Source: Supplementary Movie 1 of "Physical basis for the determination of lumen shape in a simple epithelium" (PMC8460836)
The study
The authors grow Madin-Darby Canine Kidney (MDCK) cells in Matrigel, where they form hollow spheroids, and use live imaging, drugs, altered cell lines and a physical model to ask what sets the shape of the lumen (the central opening, lined by the cells' apical faces).

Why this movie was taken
To view a newly formed lumen at high resolution. It shows one untreated spheroid of two cells, about a day old, by lattice light sheet microscopy. The cells express Lifeact-RFP, which marks actin filaments; the only signal is shown as blue to black on white, darker apparently meaning brighter fluorescence. Left pane: XY slice through the lumen. Right pane: YZ slice of the same spheroid. Scale bar 5 µm. There are 60 frames and no printed clock. The description says the movie lasts 10 s in real time, but the methods give 1–5 s between z-stacks, so the frame interval is uncertain.

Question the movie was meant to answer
How are the apical surfaces around a young lumen arranged relative to each other, and how do they behave over time?

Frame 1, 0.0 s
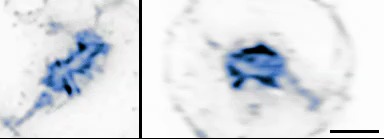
Two MDCK cells are building a shared lumen. Each turns its apical face inward and its basal face toward the Matrigel, and they adhere along a lateral contact. In MDCK generally, apical membrane with its negatively charged podocalyxin is delivered to this contact, tight junctions seal the rim, and ion transport draws in water. The apical cortex of actin and myosin, bearing microvilli, can resist or reshape the opening. The movie asks whether the young apical surfaces are pressed together or held apart by fluid, and whether they stay still.

Here the cells are already polarized: Lifeact-RFP reports actin far denser around the lumen than in the thin basal cortex, the faint outer ring in YZ. In XY, two ragged actin-rich surfaces face each other across a narrow, roughly parallel cleft about 8 µm long, and a fainter actin line leaving one end is probably the lateral contact. The lumen is slit-like and folded rather than a smooth sphere, which suggests that pressure is not stretching it taut. In YZ, thick actin patches cap one side and splay outward on the other; these could be membrane folds, microvillus clusters or junctional actin. Weaker signal inside the outline may be apical membrane cut obliquely, so one frame cannot settle how much open fluid space exists.

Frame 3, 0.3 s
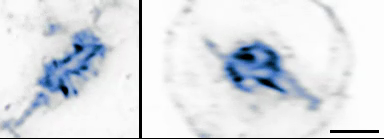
The apical surfaces keep their arrangement over this interval, while the whole lumen moves. In XY, the facing actin-rich surfaces, the cleft between them and the dense patches all shift together by about 0.3 µm, without clear opening or closing.

In YZ, the thick actin cap abruptly gives way to a loop around a paler pocket, with another small pocket below. The lumen's shift is in the direction that carries it through the YZ plane, and XY otherwise stays stable, so this is very probably a different part of the folded apical cortex entering the slice rather than actin being rebuilt. The pockets could be small fluid spaces or cytoplasm enclosed by infolded membrane; Lifeact cannot distinguish them.

The fainter actin reaching from opposite sides of the lumen toward the basal cortex, partly visible before, now joins the lumen more continuously, strengthening the reading that the lumen sits within the lateral contact between the two cells.

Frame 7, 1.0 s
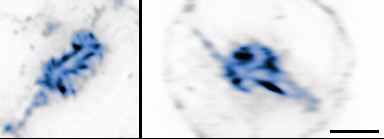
The young lumen holds its folded architecture while actin within its walls shifts slightly. In XY, the two apical surfaces stay parallel across the narrow cleft, with no steady widening or closing, so there is no sign that fluid pressure is pushing them apart here. In YZ, the pale pockets persist from frame to frame, so they are lasting parts of this folded apical region, and the earlier abrupt change looks still more like a different slice than rebuilding.

Around the pockets, Lifeact-RFP gradually thickens in one rounded and one elongated patch while the arc joining the folds fades. Actin filaments may be gathering there by assembly or myosin-driven flow, or the folds may be tilting slowly through the slice. Four steps at 1–5 s each would leave time for cortical turnover; 0.7 s of real time would favour movement.

The lateral contact also becomes thinner and more beaded in XY, with a bright spot at its outer end, perhaps from uneven junctional actin.

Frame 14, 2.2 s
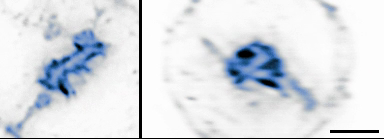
The apical cortex is slowly refolding while the lumen stays narrow. In YZ, the actin-rich patch on one side sharpens over several frames into a wedge pointing inward, between the rounded patch and the elongated one, which becomes shorter. Paler bands run along both sides of the wedge and partly join, so the earlier "pockets" may be branches of one folded cleft rather than separate compartments. If so, the wedge is a fold of one apical surface pushing into the lumen, as expected where little pressure flattens the membrane. Actomyosin contraction could drive this, but slow drift through the slice could look similar.

In XY, the facing surfaces keep their spacing, while the jagged actin along them merges into fewer, more continuous ridges with a zigzag outline, which fits the fold changes in YZ.

The lateral contact's outer spot spreads into a short crossbar, probably where the two cells' basal surfaces diverge; actin there may be remodelling.

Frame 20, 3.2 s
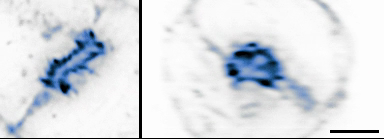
The apical cortex shows fewer inward folds and a more continuous actin border, without the lumen inflating. In YZ, the wedge blurs and loses its inward point, so the fold proposed earlier was either short-lived or has tilted out of the slice. Meanwhile the rounded patch stretches along the border, the patch nearest the opposite end of the lumen darkens, and the far wall becomes a thin, nearly continuous line. Actin may be redistributing along the cortex, but the lumen also drifts about 0.1 µm through the YZ plane, enough to contribute.

In XY, one apical surface becomes a row of dense beads mostly 0.6–0.7 µm apart, perhaps microvillus clusters or small corrugations, and the cleft keeps much the same width. The cleft still carries far more Lifeact signal than the cytoplasm, as expected if microvilli or obliquely cut membrane fill much of it.

The crossbar at the outer end of the lateral contact contracts back to a spot, which suggests that junctional actin there can change reversibly, though a small shift of the contact through the slice could do the same.

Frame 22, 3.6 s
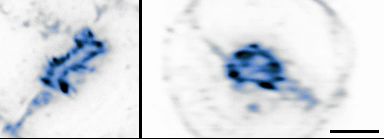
The apical surfaces keep their arrangement while actin changes locally around them. In YZ, the dense border patches and the pale spaces persist. A blunt remnant of the inward wedge still separates two of those spaces, so my last note overstated its loss. Its inner part now fades a little while its base on the wall darkens, as if the fold is flattening back into the cortex or tilting out of the slice. In XY, the cleft keeps its width, but the row of actin beads breaks into fewer, uneven clusters, so that spacing was not fixed.

A compact actin spot also appears in the cytoplasm a few microns from the lumen, where only faint streaks lay before. It may be an actin-coated vesicle or endosome entering the slice, or a brief burst of actin assembly; Lifeact alone cannot show whether it carries apical cargo.

The lateral contact's outer spot spreads into a crossbar again, supporting repeated, reversible remodelling where the cells meet the matrix.

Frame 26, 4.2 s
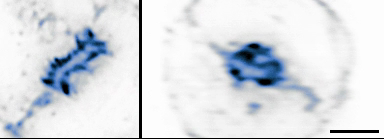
The apical cortex shows a deeper inward fold in YZ while the lumen stays narrow. The blunt wedge grows over successive frames into a curved actin ridge that reaches across to the large patch on the facing side, whose densest part has also shifted inward. The flattening I suggested last time therefore did not continue. The ridge now separates a small pale pocket from a longer pale band, probably one branch of the folded cleft. Gradual actin assembly or actomyosin contraction could build the ridge. However, the lumen drifts steadily through the YZ plane by about 0.15 µm in total, so the slice may instead be travelling along a ridge that was already there.

In XY, the cleft keeps its width and only the fine actin clusters rearrange. A surface this wrinkled is not being stretched smooth by pressure, whichever explanation of the ridge is right.

In YZ, the lateral contact narrows from a splayed band to one thin line hooked near the basal cortex, perhaps as it straightens into the slice. The cytoplasmic actin spot persists almost in place, making a very brief assembly burst less likely.

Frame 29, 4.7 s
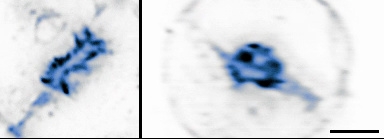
The lumen stays narrow and folded, and the sudden change around its border comes from the lumen moving through the YZ plane. Two dense patches on one side first merge step by step into a thick band, much like the cap seen at the start, as the lumen returns close to its starting position. They then split abruptly into a compact round patch and a small cap in one step, when the lumen jumps about 0.2 µm the other way. The cytoplasmic spot fades in that same step, so its lifetime stays unresolved. The inward ridge still separates the two pale spaces, but its middle straightens and thins, probably for the same reason. The XY cleft keeps its width, with no sign of inflation.

In XY, a faint actin arc in the cytoplasm becomes a nearly complete ring a little over 2.5 µm across. It may be actin around a large endosome, macropinosome or apical vacuole, formed here or moving into the slice.

The lateral contact in YZ broadens again into a diffuse band, perhaps because the sheet-like contact is now cut more obliquely.

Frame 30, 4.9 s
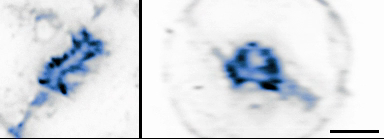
The folded lumen moves sideways through the YZ plane, so that slice now crosses a wider part of one cleft branch; no opening of the lumen needs to be inferred. In this single step the small pale pocket becomes larger and clearer, about 1.8 µm long, the actin ridge beneath it thins in the middle to leave a short wedge on one wall, and the compact round patch gives way to a smaller, elongated one. In the same step the whole lumen shifts by about a quarter of a micron in XY, the largest step in the movie. Once that shift is allowed for, the XY walls are almost unchanged.

The fading of the lateral contact on one side and the new cytoplasmic speck fit the same displacement. A fold retracting at the same moment cannot be excluded, but nothing here requires one. What the step does show is how finely the apical surface is folded, since moving the cut by a fraction of a micron changes the pattern this much.

In XY, the cleft keeps its width. The large cytoplasmic ring persists, its actin stronger along one arc, so it was not a single-frame appearance.

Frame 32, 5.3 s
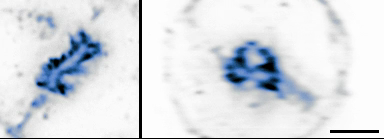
The lumen keeps sliding through the YZ plane, by almost 0.2 µm more, and this slice shows a deep fold in one apical wall. The short wedge becomes a dense, inward-pointing triangle, and a fainter actin bridge is visible between its tip and the facing patch. The large pocket stays open, while the pale band beneath it becomes two lobes as its outer actin border fades in the middle and actin on one flank condenses into an elongated patch. The first of the two steps, when most of the shift occurs, brings most of the change, so reslicing is the simplest explanation; some actin gathering at the fold base remains possible.

In XY, after allowing for the shift, the cleft and its actin clusters barely change, so the lumen is not inflating. The large cytoplasmic ring loses its clear centre and becomes a short, bent arc above a smaller, faint outline. The spheroid also moves slightly along the depth axis, so the XY plane may now graze the edge of this compartment rather than pass through its middle. Shrinkage or deformation of a dynamic endosome or macropinosome is possible but not shown, and its contents and any fusion with the lumen remain unseen.

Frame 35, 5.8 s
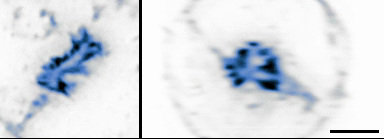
The lumen turns back and slides through the YZ plane toward its earlier position, while staying narrow overall. In YZ, the large pocket becomes shorter as Lifeact signal fills its outer end. Around it, one border cluster darkens while its neighbour fades, the elongated patch across from the wedge shortens and breaks up, and the two lobes near the wedge's base merge into one dense mass. Most of this occurs over the last steps, as the lumen moves back by about 0.2 µm, so these are mainly different parts of the same folded cortex and not evidence that the pocket itself is closing. The inward wedge persists across the change of position, so it is an extended ridge rather than a local spike.

In XY, the cleft keeps its width, arguing against collapse or inflation. The cytoplasmic arc now belongs to a broken outline of actin spots around a pale area roughly 4 µm wide and 3 µm high. Patchy actin around a persistent compartment, or around several neighbouring ones, is likelier than a single shrinking vacuole. In MDCK cells, micrometre-sized vacuoles lined with apical microvilli can deliver membrane to the new lumen (PMC13547361), but nothing in this movie identifies the outline as one.

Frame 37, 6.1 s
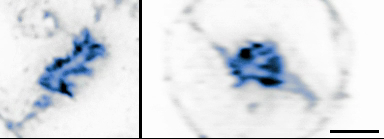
The lumen continues to slide back through the YZ plane, by about 0.2 µm over two steps, with no sign of inflating. In YZ, one border cluster darkens and grows into a compact patch about 1.1 µm across while the actin just beneath it fades. This round patch lies where one was seen when the lumen last held this position, so it has probably come back into the slice rather than been assembled here.

Across the lumen, the inward wedge keeps its shape but loses Lifeact signal in its body, and along the opposite border a separate cluster fades as a thin actin arc joins it to the dense patch at the far end. Both fit a cut through a different stretch of the same folds, and neither shows that filaments moved.

The small pocket also becomes less clear. The lateral contact lengthens on one side of the lumen and becomes more diffuse on the other, as expected from the same displacement.

In XY, the cleft keeps its width, the broken cytoplasmic ring persists, and the crossbar draws back toward a spot again.

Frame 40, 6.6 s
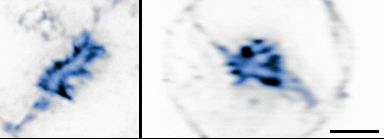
The apical cortex keeps its folded layout while its actin resolves into more separate clusters, and the lumen does not inflate. In YZ, the round patch and the dense patch at the far end stay in place. Between them, the flank facing the wedge breaks into short, distinct projections, and the small cap separates more clearly from its neighbours. The wedge narrows at its lower side but remains. Local gathering or turnover of filaments could do this, though the lumen drifts by about 0.1 µm through the YZ plane and the lateral contact splits from a diffuse band into two strands, so the slice has shifted slightly.

In XY, the cleft keeps its width and the largest actin cluster on one wall shrinks a little. Along the lateral contact, diffuse actin condenses into discrete beads and the outer spot becomes a pair, perhaps junctional actin remodelling.

The wide, broken cytoplasmic outline resolves into two smaller neighbouring loops, each about 2 µm across. This favours several adjoining actin-coated compartments over one large one, or a compartment of irregular shape cut at a different level; Lifeact shows only the coat.

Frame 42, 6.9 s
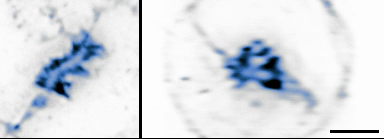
The lumen slides through the YZ plane again, by about 0.2 µm, and keeps its narrow form. In YZ, the round patch gives way abruptly to a small remnant as a band of actin appears beneath it along the pocket's border. Across the pocket, the inward wedge regains Lifeact signal and sharpens, and the pocket between them becomes clearer. This is the pattern this slice showed when the lumen was last displaced this far, so the patch has most likely left the slice and come to no harm. Most of the change falls in the one step that carries most of the shift, and a cytoplasmic speck appears with it.

In XY, the cleft keeps its width while the dense clusters along one wall soften into a smoother band. The two cytoplasmic loops open into scattered actin spots around a wider pale area, roughly 5 µm across. A patchily coated compartment and separate actin-coated vesicles are both still possible.

At the outer part of the lateral contact, a bright, compact actin spot appears, a short way in from the basal cortex. It could be a local junctional accumulation, or one that has moved into the slice.

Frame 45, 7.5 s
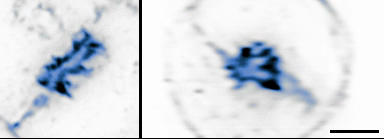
The lumen starts to slide back through the YZ plane, and the round actin patch starts to return with it. In YZ, the band beneath the patch site fades gradually over the interval, most clearly in the last two steps. The small remnant changes little until the final step, when it becomes a dense block about 1 µm across. The lumen likewise holds nearly still until that step, then moves back by about 0.1 µm, and a cytoplasmic speck appears at the same moment. The patch is therefore best read as a lasting accumulation at one place on the cortex, perhaps a fold base, that the slice leaves and re-enters. The earlier fading of the band, while position barely changed, is a better candidate for real actin turnover.

Across the pocket, the inward wedge loses some signal between its tip and base but keeps its outline, and the pocket narrows slightly. The far-end patch flattens along the border as the thin wall beside it thickens into a more continuous arc.

In XY, the facing surfaces hold their spacing. A ring of faint actin is briefly visible around the pale cytoplasmic area before fragmenting again, so a persistent, patchily coated compartment is more plausible than scattered vesicles.

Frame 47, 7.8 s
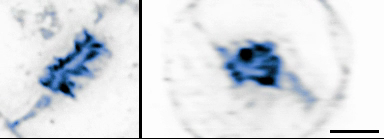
The lumen keeps sliding back through the YZ plane, by almost 0.3 µm over two steps, while staying narrow. In YZ, the dense block becomes a round patch, about 1.3 µm across after the first step and then merging toward its neighbour. Beside it, the small cap and its neighbour give way to one elongated patch, and the arc beneath them blurs. Across the lumen, the inward wedge thins to a faint strand and the small pocket fills with Lifeact signal, while the longer pale band stays open.

These changes resemble earlier ones each time the lumen returned toward this position, so they chiefly show the cut passing into a neighbouring, more actin-rich part of the fold. Loss of actin from the wedge and closure of the pocket need not have happened. The lasting patch, met again after each excursion, points to a stable accumulation on the cortex.

In XY, the cleft keeps its width. The cytoplasmic ring contracts into a tighter cluster with a diffuse patch on its lumen-facing side. Separate actin-coated structures could do this, and so could a compartment cut at a different level; its cargo remains unknown.

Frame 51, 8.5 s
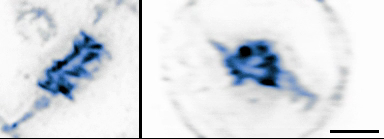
The lumen reverses direction once more and drifts about 0.15 µm through the YZ plane, so the inward fold and its pocket come back into view while the lumen stays narrow. In YZ, the strand left of the wedge darkens from the wall inward over several steps into a tapered projection, as the pocket clears and lengthens. The longer pale band beneath keeps its place. The pocket has now appeared and vanished several times in step with the lumen's position, so its changes are mostly what the slice crosses and say little about fluid gain or loss.

The round patch shrinks slightly but persists, while its elongated neighbour condenses into a fainter spot. Actin assembly or contraction could sharpen the fold as well, but the shared timing with the drift makes that hard to claim.

In XY, the cleft keeps its width. The clustered cytoplasmic actin spreads into an open arc around a pale area over 3 µm wide, and its lumen-facing patch fades, favouring a patchily coated compartment over scattered vesicles.

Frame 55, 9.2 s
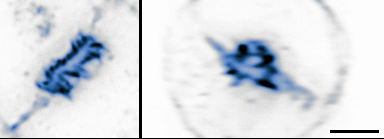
The apical cortex seems to concentrate actin at the base of its inward fold, while the lumen stays narrow. In YZ, the base of the wedge darkens step by step into a dense block about 1 µm across, then the tip thins in the last step. The round patch meanwhile shrinks steadily and a thin actin band forms beneath it, so the small pocket becomes clearer and more completely ringed. On the opposite border, a small cluster also condenses. The lumen moves only about 0.1 µm over the interval and every step is small, so local actin turnover or contraction is a better candidate here than in the abrupt changes before, though Lifeact cannot show whether filaments actually move between sites and reslicing is not excluded.

In XY, one apical surface resolves again into a row of beads, possibly microvillus clusters or corrugations, as the cleft keeps its width. The dense cluster near the lateral contact becomes more diffuse. The cytoplasmic arc breaks into two clumps, so whether it coats one compartment remains unresolved. The bright spot near the outer end of the lateral contact persists, but dims and stretches along the contact.

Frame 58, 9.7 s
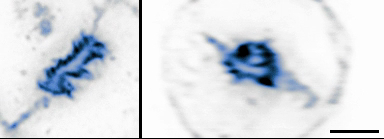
The apical border looks more continuous in this YZ slice, but mainly because the lumen shifts through it again; the lumen itself stays narrow and folded. The dense block at the wedge base disperses over two steps into a thicker band along that wall, while the wedge persists as a thinner ridge between the pocket and the longer pale band. The round patch grows mostly in one step, and the far-end patch becomes more compact. In that one step the lumen moves about 0.12 µm, the outer rim darkens and a new cluster appears near the lateral contact, so reslicing probably accounts for most of the abrupt part. Actin turnover could still contribute to the dispersal of the block.

In XY, the cleft keeps its width. So far the two apical surfaces face each other closely and their actin changes slowly without net inflation, consistent with low lumen pressure, though pressure was not measured.

One cytoplasmic clump fades as the other becomes denser, and the lateral contact's outer spot spreads toward the basal cortex again.

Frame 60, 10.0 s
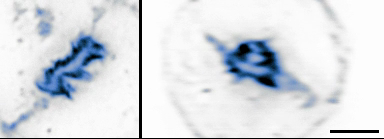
The lumen finishes the movie narrow and folded, with its inward fold again sharply outlined. In YZ, the wedge and the cluster above it darken into two dense projections over two steps. The pocket lengthens from about 1.0 to 1.3 µm and tapers between them. The round patch holds, then shrinks slightly, while the far-end patch stretches along the border. Local actin assembly or contraction could sharpen the folds, but the lumen drifts about 0.1 µm back through the YZ plane and one cytoplasmic speck fades as another appears, so reslicing probably contributes.

The longer pale band in YZ and the cleft in XY keep their width, so the pocket's lengthening is not general inflation. Across the movie, the two apical surfaces stay closely opposed, their actin ridges about 1.3–1.6 µm apart in XY, while the fine pattern along them changes slowly. Many of the quicker changes in YZ came instead from the lumen moving through that slice. This fits a lumen whose shape is not set by pressure pulling its walls smooth, though neither pressure nor tension was measured here.

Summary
Two MDCK cells share a young lumen within their lateral contact, each lining it with an actin-rich apical cortex. From 0.0 to 10.0 s the lumen stays narrow and folded: in XY it is about 8.5 µm long and its facing actin ridges remain 1.3–1.6 µm apart, without steady inflation or collapse. The fine pattern along those ridges changes slowly and continuously, with rows of beads appearing and merging. The lumen also wobbles sideways, by up to 0.7 µm, through the fixed YZ slice. The abrupt YZ changes follow this wobble: the cap that becomes a loop at 0.3 s, the pocket that widens at 4.9 s and narrows by 5.8 s, and the round actin patch that vanishes at 6.9 s and returns by 7.5–7.8 s. When the lumen comes back to a similar position, a similar pattern comes back, so these are mostly one folded surface cut at different places. Some fold changes occur while the lumen barely moves (wedge sharpening by 2.2 s, actin gathering at the wedge base by 9.2 s) and are better candidates for actin turnover or myosin contraction. Low pressure fits the folded shape but was not measured; larger MDCK cysts do hold hydrostatic pressure (PMC12238380).

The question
The apical surfaces face each other closely, run roughly parallel, and are folded rather than stretched smooth. They keep a constant spacing and move together as a unit, while their actin slowly rearranges. The movie partly answers the question. Arrangement is clear in XY at 3.6, 5.8, 7.5 and 10.0 s, where two actin ridges follow each other across a paler cleft. Behaviour is less certain: reversals of the fold and pocket in YZ (4.7–8.5 s) are mostly explained by the lumen's displacement and do not show that the surfaces press together or separate. The true membrane gap and what maintains it remain unseen, since Lifeact marks cortical actin and microvilli, not membrane or fluid, and the cleft still carries much more signal than the cytoplasm. Times here are playback times; at 1–5 s per stack the sequence would span about 1–5 minutes, so rates are uncertain.

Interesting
1. The round actin patch on one apical wall is met again each time the lumen returns to the same position (4.7, 6.1 and 7.5–7.8 s). It could be a stable fold base or part of the apical junctional belt. Fairly sure that it persists, unsure of its identity. Test: follow whole volumes corrected for motion, with ZO-1 and myosin II beside Lifeact, then cut the patch by laser and measure recoil.

2. Cytoplasmic actin near the lumen forms a ring about 2.7 µm across at 4.7 s, a broken outline about 4 µm wide at 5.8 s, two smaller loops at 6.6 s, and two clumps by 9.2 s. It could coat an endosome, macropinosome or vacuolar apical compartment, a microvillus-lined vacuole that fuses to start MDCK lumens (PMC13547361). Low confidence that it is one compartment, because movement in depth also changes how it is cut. Test: track full volumes with membrane dye, Rab11 and podocalyxin.

3. The lateral contact's outer end alternates between spot and crossbar (2.2, 3.2, 3.6 and 6.1 s), and a bright spot appears there at 6.9 s and is still visible, dimmer and stretched, at 9.2 s. Junctional or cell–matrix actin may be pulsing there, though slice movement could contribute. Moderately sure of the change, unsure of its cause. Test: label E-cadherin and paxillin in motion-corrected volumes, and inhibit myosin with blebbistatin.

